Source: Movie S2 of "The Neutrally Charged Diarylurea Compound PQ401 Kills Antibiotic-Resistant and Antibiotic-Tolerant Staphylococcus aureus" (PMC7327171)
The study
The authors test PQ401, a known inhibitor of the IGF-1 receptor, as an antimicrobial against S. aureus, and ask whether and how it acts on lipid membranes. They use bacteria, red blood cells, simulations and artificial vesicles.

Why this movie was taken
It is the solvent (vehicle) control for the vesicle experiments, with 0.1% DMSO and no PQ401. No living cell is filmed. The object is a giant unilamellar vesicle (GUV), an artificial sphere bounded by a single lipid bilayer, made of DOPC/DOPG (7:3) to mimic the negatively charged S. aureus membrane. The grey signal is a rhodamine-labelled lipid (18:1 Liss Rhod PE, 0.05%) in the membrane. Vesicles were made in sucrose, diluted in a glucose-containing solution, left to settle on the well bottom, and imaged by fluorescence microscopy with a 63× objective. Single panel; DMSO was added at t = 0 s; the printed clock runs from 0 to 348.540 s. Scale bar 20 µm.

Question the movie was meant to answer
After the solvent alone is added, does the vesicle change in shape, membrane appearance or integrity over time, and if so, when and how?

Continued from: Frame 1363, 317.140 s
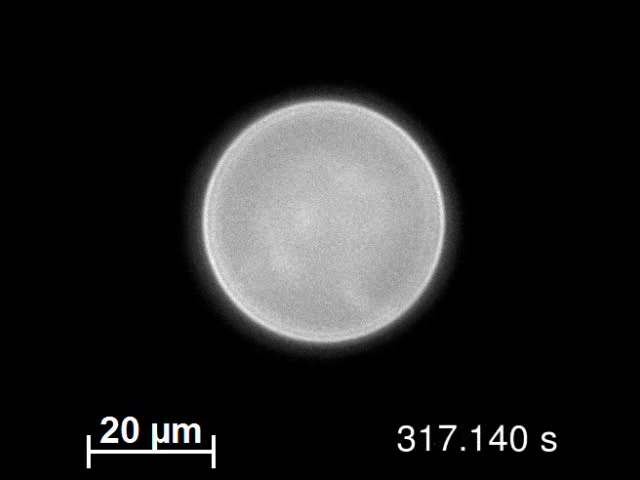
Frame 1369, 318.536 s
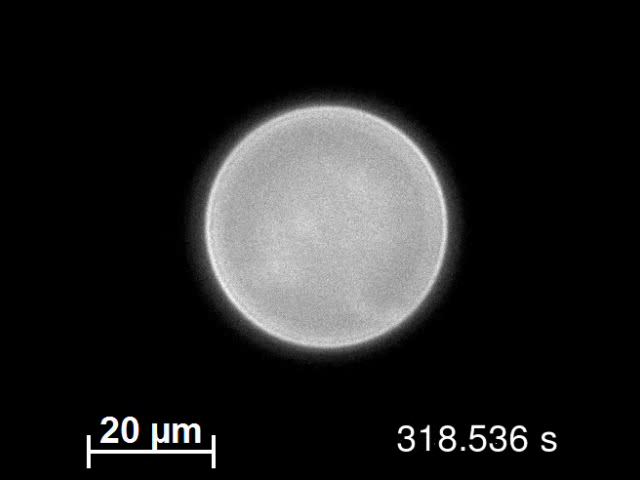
The bilayer shows no response to the solvent over these 1.4 s: it stays closed, circular and about 38 µm across, with a continuous rhodamine-lipid rim and no bud, tube or gap. The vesicle takes two steps of about 1 µm in different directions without deforming. No outside dot can be followed securely here, so these steps cannot be assigned to flow or to a shift of the view.

The interior lipid travels with the vesicle. The two diffuse patches keep their places relative to it within about 1 µm, neither merging nor brightening. The streaked patch stays about 13 µm from the centre and keeps its orientation while the vesicle changes direction, so motion blur is an unlikely cause. It is probably an elongated lipid clump or short tubule lying out of focus, though it is faint and dims slightly by the end. The interval is too short to separate tethered material from slowly diffusing material.

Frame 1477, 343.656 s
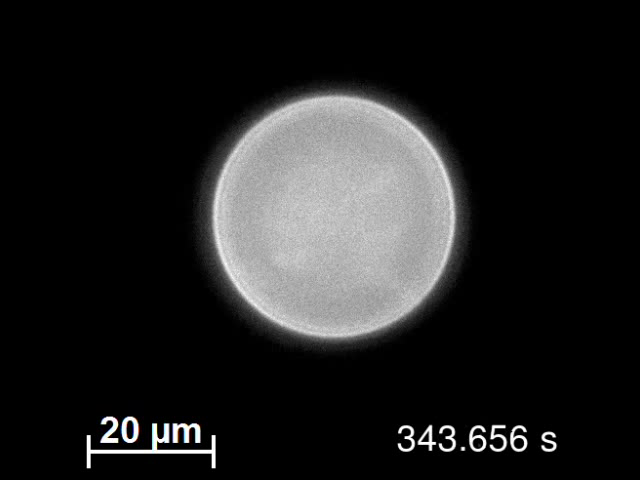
The bilayer still shows no response as the recording nears its end: after 344 s in 0.1% DMSO it stays closed and circular at about 38 µm, with a continuous rhodamine-lipid rim and no bud, tube or gap. The vesicle drifts about 2 µm, gradually and without deforming. The rim's broader inner band again fits changing focus.

Inside, one of the two diffuse patches appears to contain a small lipid clump, compact with a faint tail near 331 s and still distinct until about 338 s before it softens. If it is one object, it stays mostly 10–13 µm from the centre, wanders within some 3–4 µm and ends close to where it began. A free 1 µm particle would typically travel about 6 µm in this time, so a larger or loosely tethered clump is somewhat favoured. Its temporary sharpening probably reflects passage through focus, not growing aggregation.

The streaked patch grows vague around 325–332 s, then shows again in the same part of the vesicle from about 333 s, about 14–16 µm from the centre and pointing toward the rim. If it is one object, so lasting an elongated shape fits a short lipid tubule or strand better than a round clump.

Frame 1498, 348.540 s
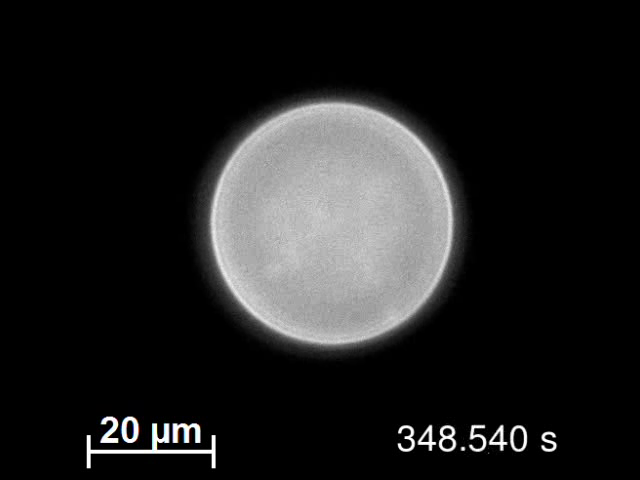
The bilayer ends the recording as it began: after 348.5 s in 0.1% DMSO it is closed and circular, still about 38 µm across, with a continuous rhodamine-lipid rim and no bud, tube or gap. Over these last 5 s it shifts only about 1 µm, mostly in the first 2 s, without deforming.

Inside, the lipid clump about 11 µm from the centre is briefly more distinct at 344.4 s, then fades to a vaguer patch near the same place, as expected for material passing through focus. The streaked patch remains in its part of the vesicle, about 14 µm from the centre at 344 s, and by 348.5 s reaches outward to about 18 µm, close against the rim. It may be a lipid strand drifting inside or along the membrane, and the outline beside it is undisturbed.

For this vesicle, then, neither the solvent nor time and imaging caused visible remodelling or rupture. Submicroscopic pores, slow sugar leakage and vesicle-to-vesicle variation remain untested.

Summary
The vesicle is a protein-free, fluid DOPC/DOPG bilayer enclosing sucrose, so its shape depends on lipid packing, tension and osmotic balance. At 0 s it is closed and round. Its outer edge stays at about 38 µm, with a continuous rhodamine-lipid rim, through 44, 156, 240, 298 and 348.5 s; no bud, tube, fold or lasting gap appears. This fits the solvent's properties: 0.1% DMSO is about 14 mM and crosses bilayers quickly, and in other work giant vesicles could be formed in 5% DMSO [PMC7376087].

The vesicle is jolted at 23, 59, 139 and 195 s, always along one line; single exposures smear by several to about 35 µm, and it is back, intact, within a second. These jolts and the apparent wandering probably come partly or wholly from stage movement or image alignment, so they do not measure stress on the membrane. Changes in rim width and interior brightness fit shifting focus, and a joint 6–7% dimming of rim and interior near 223 s fits the lamp or exposure.

The interior does vary. A compact spot is present at 0 s. A broad patch lies off-centre from about 31 s, gathers by 140 s and loosens by 156 s. Another compact spot wanders from about 138 s, a second cluster is recognisable from about 220 s, and faint bands come and go at 262–265 and about 298–302 s. None of it grows progressively.

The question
No: after solvent alone, this vesicle shows no sustained change in shape, membrane appearance or visible integrity, so there is no onset time to report. The movie answers clearly for shape and gross rupture. The closed circular outline at 0, 155.953, 239.687, 297.602 and 348.540 s shows this, and the vesicle returns intact after each jolt, as at 195.727 s.

It answers only partly for membrane appearance, because focus varies and interior patches cannot be assigned to a depth. It answers only partly for integrity, because no lumen dye is present: small pores or sugar leakage could go unseen. One vesicle cannot show variability. The companion movies make the contrast plain: with PQ401 (Movie S1) a vesicle of the same lipids gains bright clumps on its rim from about 35–42 s and abruptly loses its round outline at 99 s, while the POPC/cholesterol vesicle in DMSO (Movie S5) stays round for 300 s. Neither rim clumps nor collapse occurs here.

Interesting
First, small lipid clumps seem to move within the vesicle, in the first seconds and again from 138 s to the end. They could be nested vesicles or strands left from preparation, free or loosely tethered; one spot at 0 s makes it likely that such material predates any solvent effect. I am fairly confident that lipid material is present, but not of its depth or attachment. Confocal stacks and fast tracking, begun before DMSO, would test this.

Second, the membrane shows no visible undulation, which suggests it is under tension, perhaps from slight osmotic swelling. Confidence is moderate, since fine or fast wobbles would be missed. Flicker analysis or micropipette aspiration, with glucose osmolarity varied, would measure this; tension could affect how readily a compound remodels the bilayer.

Third, between 196 and 268 s the vesicle moves about 13 µm relative to two outside dots that keep a fixed separation. If these are camera defects, the vesicle drifted slowly across the detector, about 0.2 µm per second, while the pictures were kept centred on it. It may adhere only weakly to the well bottom, or the stage may have drifted. Confidence is low; fixed beads on the glass and interference reflection imaging would test this.

